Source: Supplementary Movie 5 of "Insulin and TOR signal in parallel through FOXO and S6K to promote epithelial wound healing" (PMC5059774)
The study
The authors use a laser to destroy one or a few cells in the epidermis of living, anaesthetised third-instar Drosophila larvae, film the healing, and test what insulin and TOR signalling do in it.

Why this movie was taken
It follows two reporters linked to insulin signalling around a single-cell wound. Red is FOXO-mCherry, a transcription factor tagged at its own gene locus; insulin signalling can influence whether it is in the nucleus or the cytoplasm. Green is tGPH, a GFP-tagged PH domain expressed under the tubulin promoter that reports the membrane lipid PIP3. No other gene is stated to be altered. Panel A shows both channels, panel B the red channel alone; white arrows in B point to nuclei of neighbouring cells. The paper notes that bright red puncta appear with all its mCherry constructs. Each frame is a confocal projection of 57 planes 0.28 µm apart. The printed clock runs from −16 to 168 min, presumably relative to wounding. Scale bars 29 µm.

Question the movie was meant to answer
Does the distribution of FOXO in epidermal cells change after a laser wound, and if so when and in which cells?

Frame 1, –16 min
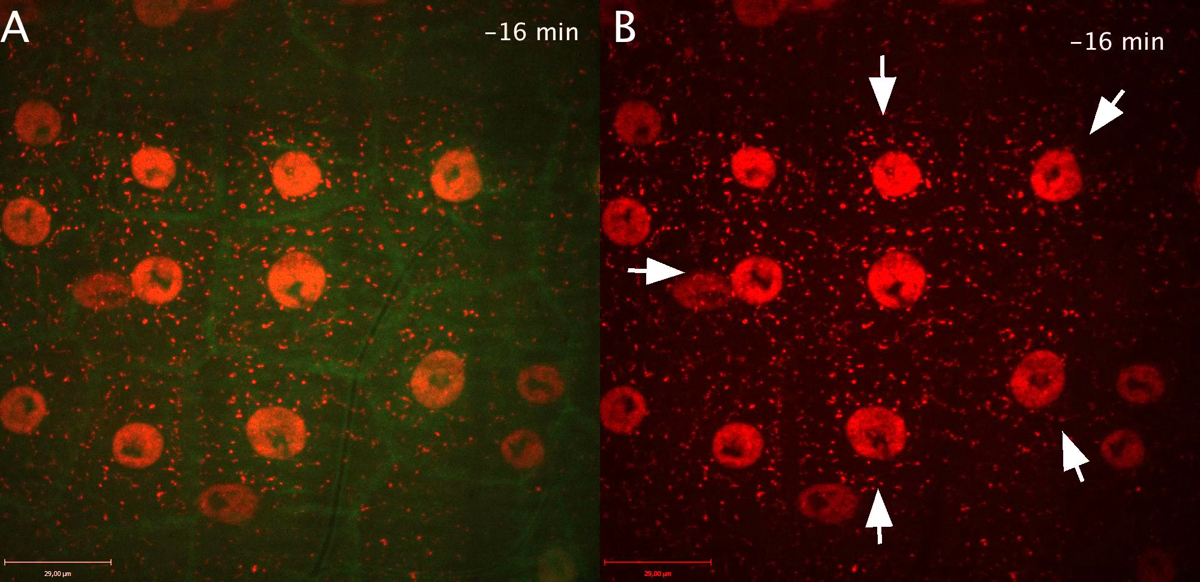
The larval epidermis is a single sheet of large, flat, polyploid cells beneath the cuticle, which they secrete. From other work, insulin receptor activation drives PI3K to make PIP3 at the plasma membrane. PIP3 recruits Akt, which phosphorylates FOXO so that it is held in the cytoplasm, while with weak signalling FOXO stays in the nucleus and regulates its target genes. The two reporters therefore read successive steps: tGPH gathers at membranes rich in PIP3, and FOXO's location reports the downstream output, although stress kinases can also move FOXO. The experiment asks whether losing one cell shifts this balance in its neighbours.

Before wounding, FOXO is concentrated in the nuclei throughout the sheet, well above the cytoplasm; the dark hollow in most nuclei is probably the nucleolus, which excludes it. tGPH marks the cell borders only as faint bands and otherwise fills cytoplasm and nuclei diffusely. Together these suggest low PI3K output at this moment, though a projection cannot measure PIP3. It need not be the undisturbed state: in another movie of this study, overexpressed FOXO-GFP is cytoplasmic when imaging starts and enters the nuclei within about five minutes, so mounting or imaging may already have driven FOXO in. Fainter nuclei probably lie deeper or belong to other cells. The cytoplasmic puncta occur with all the mCherry constructs, so they should not be read as exported FOXO. The arrowed nuclei surround a central cell, the likely target, which is still intact.

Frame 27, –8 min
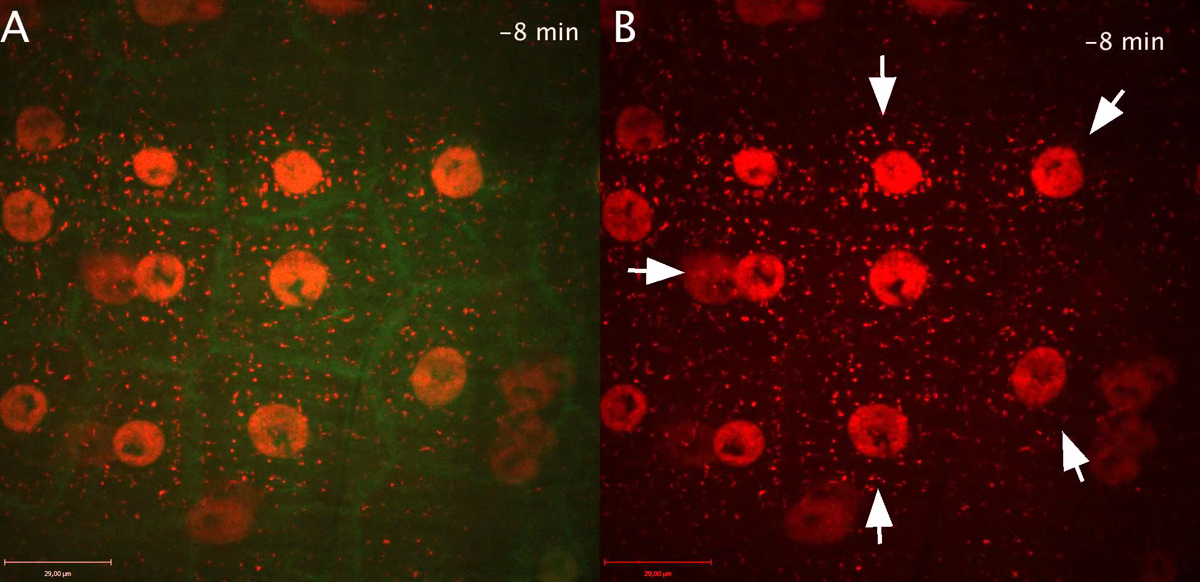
The epidermis is still unwounded and its insulin-signalling state looks steady: FOXO stays concentrated in the nuclei of the central cell and all its neighbours, with no matching rise in the cytoplasm. Because FOXO shuttles continuously in and out of nuclei in other systems, this stable pattern probably reflects a balance favouring nuclear retention. It also shows that eight minutes of anaesthesia and imaging do not by themselves drive FOXO out. The tGPH borders look slightly clearer, but a small shift in focus could explain that, so it is not evidence of more PIP3.

The fainter nuclei have shifted and become smeared or doubled while the epidermal nuclei beside them kept their places and sharp outlines. This independent movement supports the idea that they belong to a deeper layer, probably body-wall muscle that twitched while the stack was being collected. Their blurring is therefore motion, not FOXO export, and they should be left out when judging the epidermal response.

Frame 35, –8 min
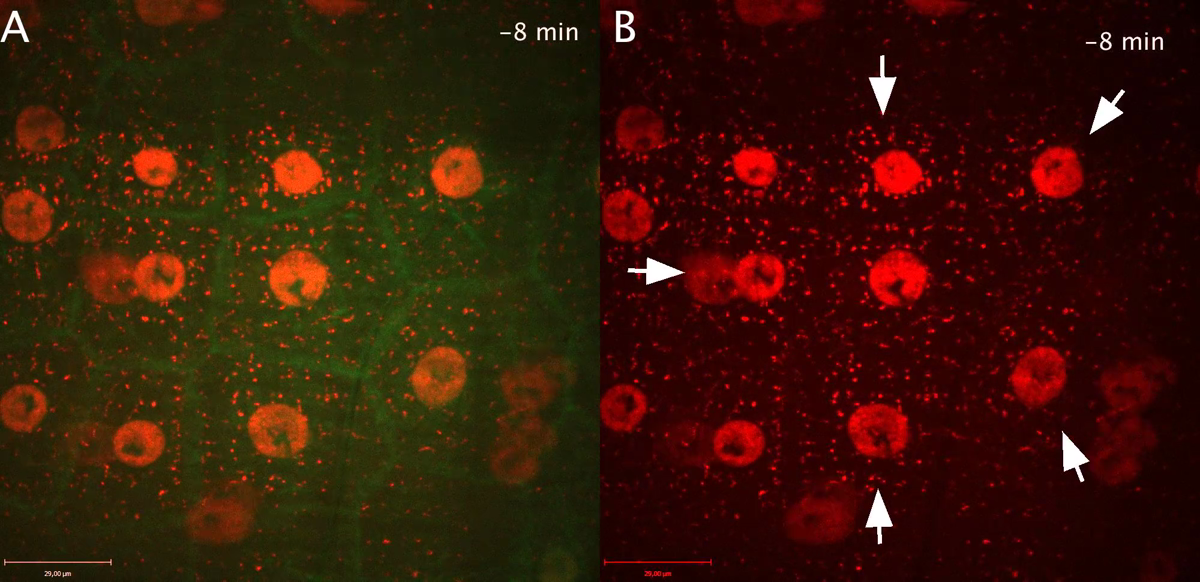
The epidermis shows no new behaviour here: the clock still reads –8 min and FOXO has the same nuclear pattern in the central cell and its neighbours, down to the individual cytoplasmic puncta. Such exact agreement means this is the same recorded time point held on screen, so it adds no further evidence that FOXO localisation is stable, and the unwounded baseline still rests on two time points.

One neighbour needs care later. Beside the central cell, the arrow tip falls on a blurred, probably deeper nucleus that partly overlaps a sharp epidermal one. The sharp nucleus, with its clear FOXO-free hollow, is probably the one to follow, because signal from the blurred nucleus could be mistaken for cytoplasmic FOXO in the projection.

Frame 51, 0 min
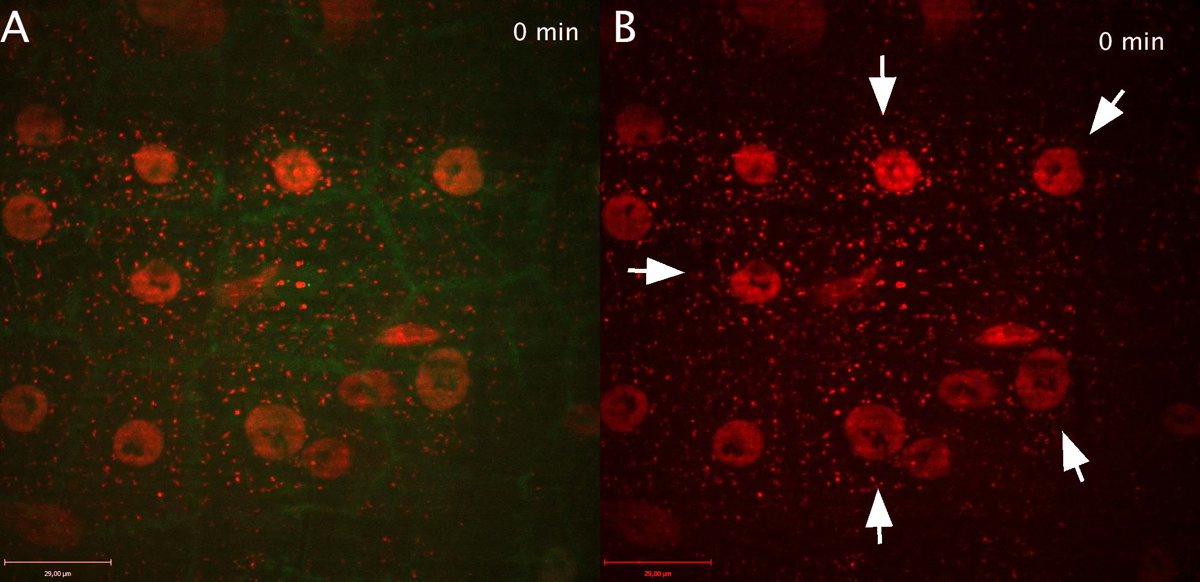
The laser has just hit the central epidermal cell: its FOXO-filled nucleus is gone, while a faint tGPH disc still marks where the nucleus stood and the cell keeps its diffuse tGPH, so it has probably not yet burst or leaked. A small group of bright points lies over that disc in both channels. Similar points appear in the target cell at 0 min in other movies of this study, so they are probably laser burns rather than enlarged FOXO puncta. The laser probably bleached or dispersed the FOXO-mCherry, so its loss here is not regulated export.

The neighbours have not yet responded visibly. FOXO remains nuclear in all five arrowed cells, with no matching cytoplasmic rise, and tGPH does not build up at the borders facing the target. Their nuclei are dimmer, but so are distant nuclei and the tGPH signal, which points to bleaching or a focus change rather than export.

The deeper nuclei have rearranged: the blurred ones beside the left neighbour and at the right have left their places, while a spindle-shaped nucleus, two rounder ones and a smear appear near the wound. Muscle contraction, perhaps provoked by the laser, could explain this, though the smear might be remains of the target. The left neighbour's sharp nucleus stayed, confirming it as the one to follow.

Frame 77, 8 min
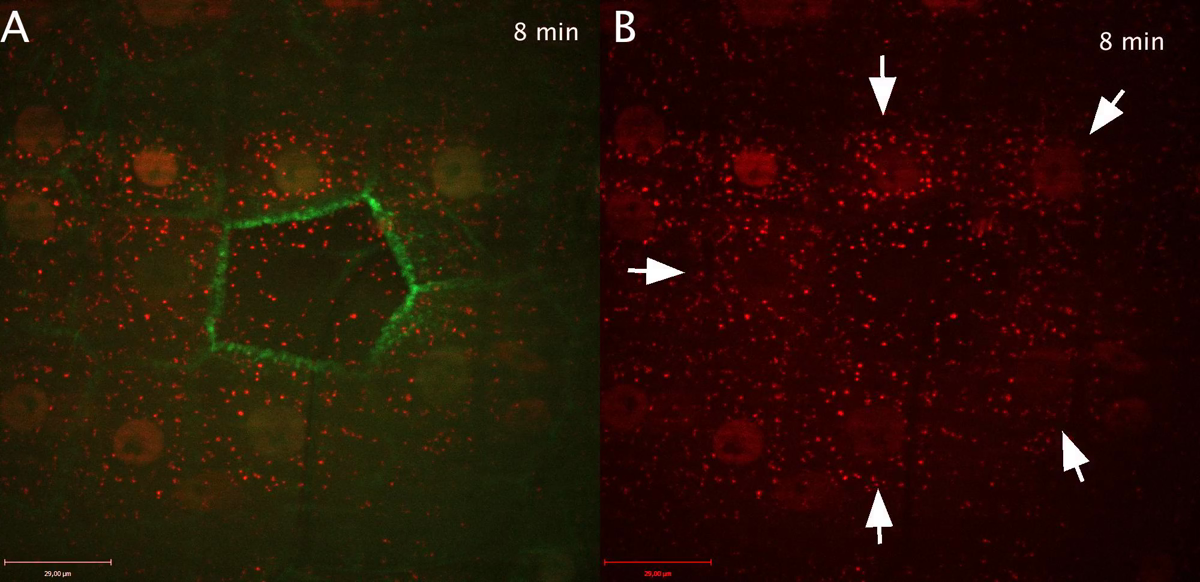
Within eight minutes the cells around the wound switch to what looks like high insulin/PI3K signalling. tGPH has built up along the five borders facing the dead cell, and also along the border between the two right-hand neighbours near the wound, suggesting PIP3 there, although membrane crowding could add to the signal. FOXO has left the nuclei of the five arrowed neighbours: the left and lower-right nuclei barely stand out from their cytoplasm, and the other three keep about a fifth of their contrast. Their tGPH-filled nuclei have not faded with it, and diffuse mCherry has risen around the upper neighbour's nucleus and slightly in the left cell, which fits export, probably through Akt phosphorylation, rather than bleaching. In larval wounds FOXO leaving the nucleus is thought to permit actomyosin cable assembly (PMC6352908).

The two left-hand cells diagonal to the wound, which meet it at most at a corner, keep more than half of their nuclear FOXO. Farther left, however, nuclei that do not touch the wound have also lost much of theirs while their tGPH held, so the loss at this moment may extend beyond the first row. Which reporter changed first is unresolved. The dead cell's interior has lost diffuse tGPH, consistent with leakage.

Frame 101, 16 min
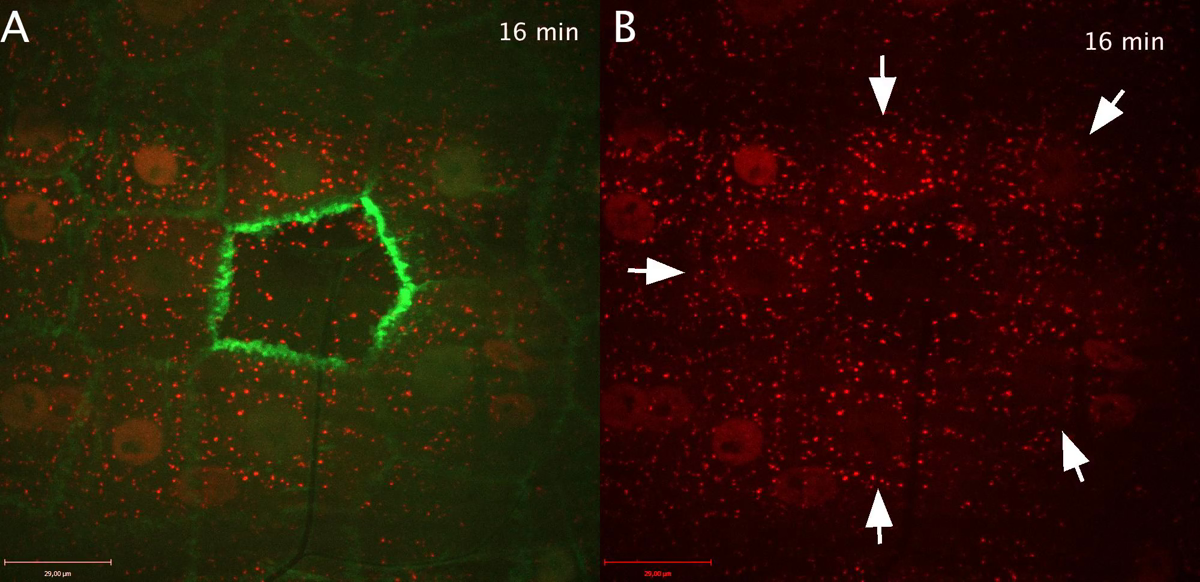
The bordering cells strengthen their polarised PI3K-type response over these eight minutes. tGPH is much brighter and thicker along the membranes facing the dead cell, except for a gap at the lower-right corner, while it has weakened on the border between the two right-hand neighbours. PIP3 is therefore probably concentrating at the wound-facing membrane. That edge has become ragged, perhaps by ruffling or fine protrusions, and membrane folding could add to the signal. The wound's original outline has hardly moved, so this response comes before substantial closure.

FOXO falls further in the upper and upper-right neighbours' nuclei, which are still visible by diffuse tGPH; focus loss alone would not remove FOXO so selectively. Diffuse mCherry around the upper nucleus and in the left cell is clearer, supporting export. Both diagonal cells keep nuclear FOXO. One far-left nucleus has regained about half of its earlier FOXO contrast while its tGPH scarcely changed, so its dimming at 8 min was probably a brief, real loss rather than focus. FOXO-GFP in another wound of this study also leaves second-row nuclei at 10 min and returns there by about 25 min. The early response may thus reach past the first row and persist only in the bordering cells.

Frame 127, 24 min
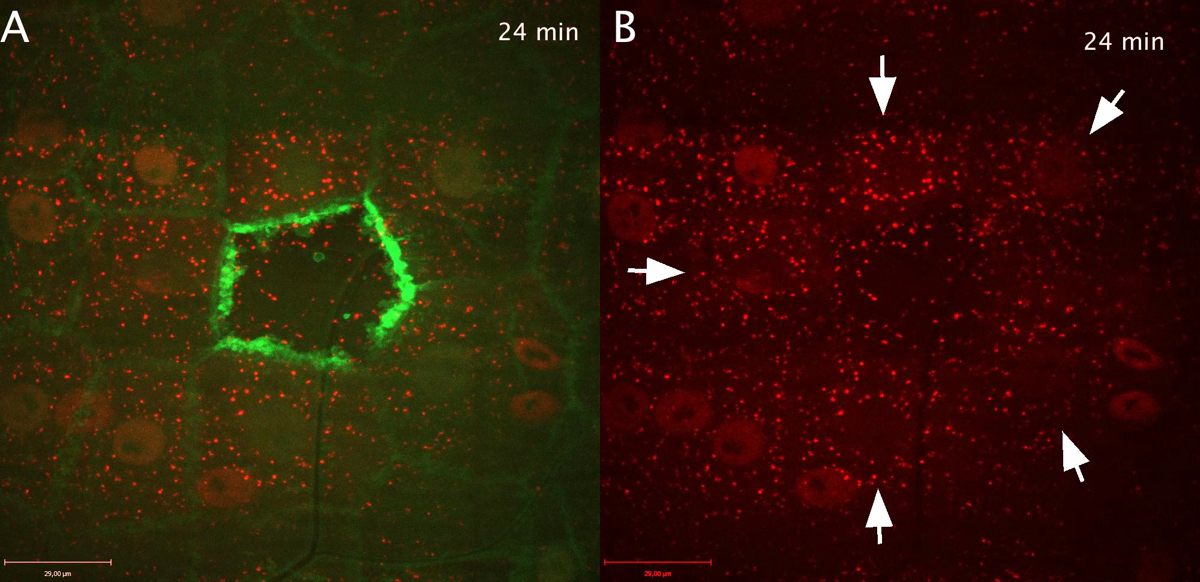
The bordering cells keep up their PI3K-type response and now seem to be remodelling the wound-facing membrane. tGPH broadens from a ragged band into lobes and small hollow loops reaching into the gap, which suggests PIP3-rich ruffles or blebs. Two small tGPH-lined rings have appeared inside the gap: they could be vesicles, protrusions cut across by the projection, or membrane remnants of the dead cell. The five sides have barely moved and the lower-right gap in tGPH persists, so the cells are still reshaping their edges more than closing the wound.

FOXO stays low in all five arrowed nuclei, so its loss is sustained. The smear over the left neighbour's nucleus is probably a deeper nucleus shifting, as the right-hand pair has, rather than FOXO returning. Both diagonal cells still hold nuclear FOXO, but it stands out less, with more cytoplasmic haze. This may be a weaker response spreading outward, although sharper deep nuclei suggest a focus change could contribute.

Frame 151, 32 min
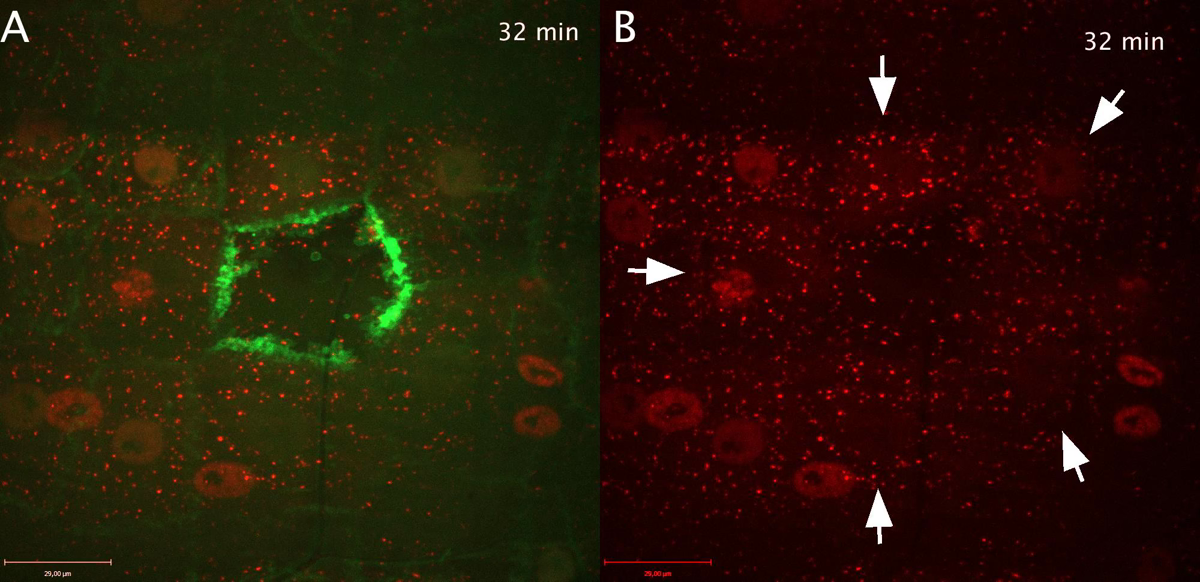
The bordering cells hold their PI3K-type response and keep reshaping the wound-facing membrane with little net closure since 24 min. tGPH stays strong on the left and right sides but falls most on the upper side, to less than half. The left neighbour has extended a short process into the gap, while the upper-right neighbour has pushed out new lobes beside a cluster of mCherry bodies that has lain at that edge since 8 min. The lobes could be PIP3-rich protrusions carrying cytoplasm, or membrane engulfing debris; the frames cannot separate them. tGPH now also breaks at the lower-left corner, so the enriched membrane is not a continuous ring. The larger tGPH ring in the gap has stayed put, which fits a stranded vesicle or remnant better than an active protrusion.

FOXO remains low in the arrowed nuclei. The bright, mottled mass by the left neighbour's nucleus is probably a deeper nucleus, since other deep nuclei brightened too. Outer cell borders faded meanwhile, suggesting deeper focus, so the dimmer tGPH on some wound edges need not mean less PIP3. The upper-left diagonal cell clearly retains nuclear FOXO, giving no support for an outward-spreading response.

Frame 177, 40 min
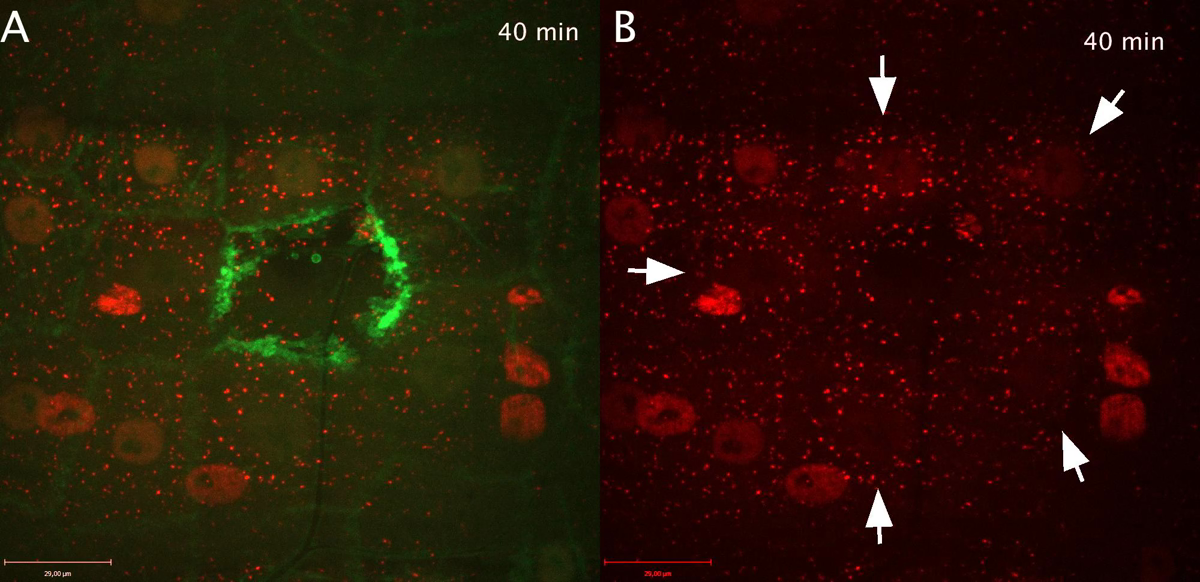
The bordering cells sustain their PI3K-type response and are beginning to cover the gap. tGPH is still strongest on the left and right sides; along the upper edge it has thinned further, and beneath it a faint tGPH veil and a strand reach into the upper-left part of the wound. The area free of tGPH membrane has shrunk noticeably since 32 min although the original borders have hardly moved, so thin protrusions rather than shrinking sides probably do the work. The breaks at both lower corners persist. The stationary ring has brightened and a smaller body now lies beside it, which fits stranded or collecting membrane.

The upper neighbour's nucleus shows a little more FOXO. Its tGPH rose only slightly, and the upper-left diagonal nucleus did not gain FOXO, so a first small re-import is more likely than focus alone. It coincides with the loss of tGPH from that cell's wound edge. The other bordering nuclei stay low. The bright mottled nucleus has slid away from the left neighbour's own nucleus, which remains a faint, puncta-poor disc, supporting the view that the bright one is deeper.

The mCherry cluster in the upper-right corner of the gap has become clearer. It could be debris or a blood cell.

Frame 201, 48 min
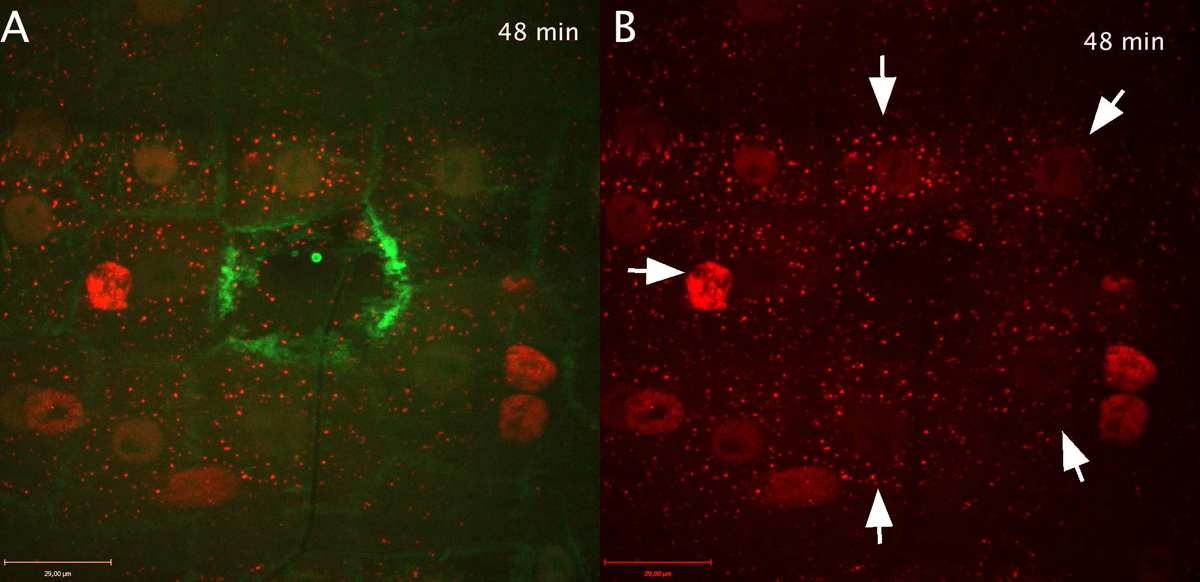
The bordering cells stay in their PI3K-type state, but its intensity is becoming uneven around the wound. tGPH remains strong on the left and right sides, while along the upper edge it has almost gone and along the lower edge it has thinned to a fainter, more diffuse mesh. Borders away from the wound have become clearer, so a general loss of signal does not explain this. PIP3 may be falling there, or folded membrane may be flattening into thin sheets: a faint tGPH veil now covers most of the wound's upper left, down to the stationary body, so the clearly open area is smaller though the original sides stay put.

That stationary body has changed abruptly from a hollow ring to a filled, intensely tGPH-positive sphere. It may be taking up or concentrating membrane or dead-cell material, although a remnant changing its own fluorescence is possible; its brightness should not be read as PIP3 signalling.

FOXO remains low in most bordering nuclei. The upper neighbour's keeps the small gain of the previous time point. The bright mottled body now at the left arrow tip has moved and rounded up, while the left neighbour's own nucleus stays a dim disc beside it; this is not FOXO returning.

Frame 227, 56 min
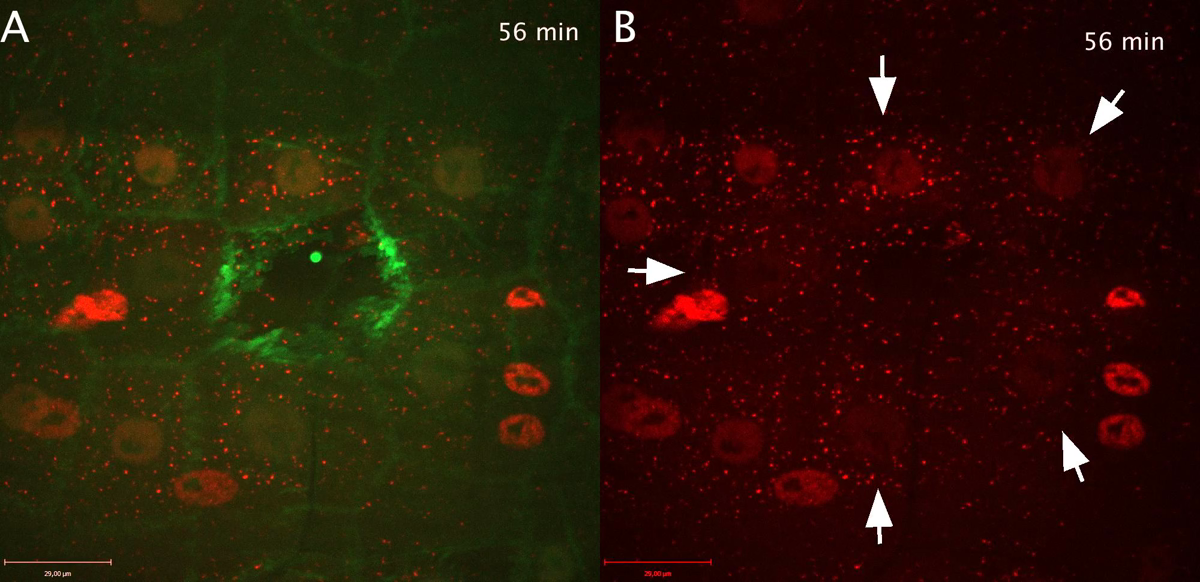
The bordering cells sustain their PI3K-type response at most of the wound edge, while the upper neighbour is already bringing FOXO back into its nucleus. That nucleus gains clearly, by more than half since 48 min, although its own tGPH barely changes, so focus does not explain it. Its wound-facing edge lost most of its tGPH during the preceding quarter of an hour, so falling PIP3 signalling in this one cell could have released its FOXO. The upper-right nucleus rises only slightly, and FOXO remains low in the left and both lower neighbours; the left one's own nucleus is a bare, faint disc because the bright body has slid away from it.

tGPH on the left and right sides has spread from a compact band into oblique streaks and lobes, and the lower-left edge has regained bright streaks pointing into the gap. The membrane is probably cycling through ruffles or thin protrusions. Together with the faint veil along the upper and lower edges, these leave a clearly dark area less than half of that at 8 min, so thin membrane has covered much of the wound while its original borders remain in place.

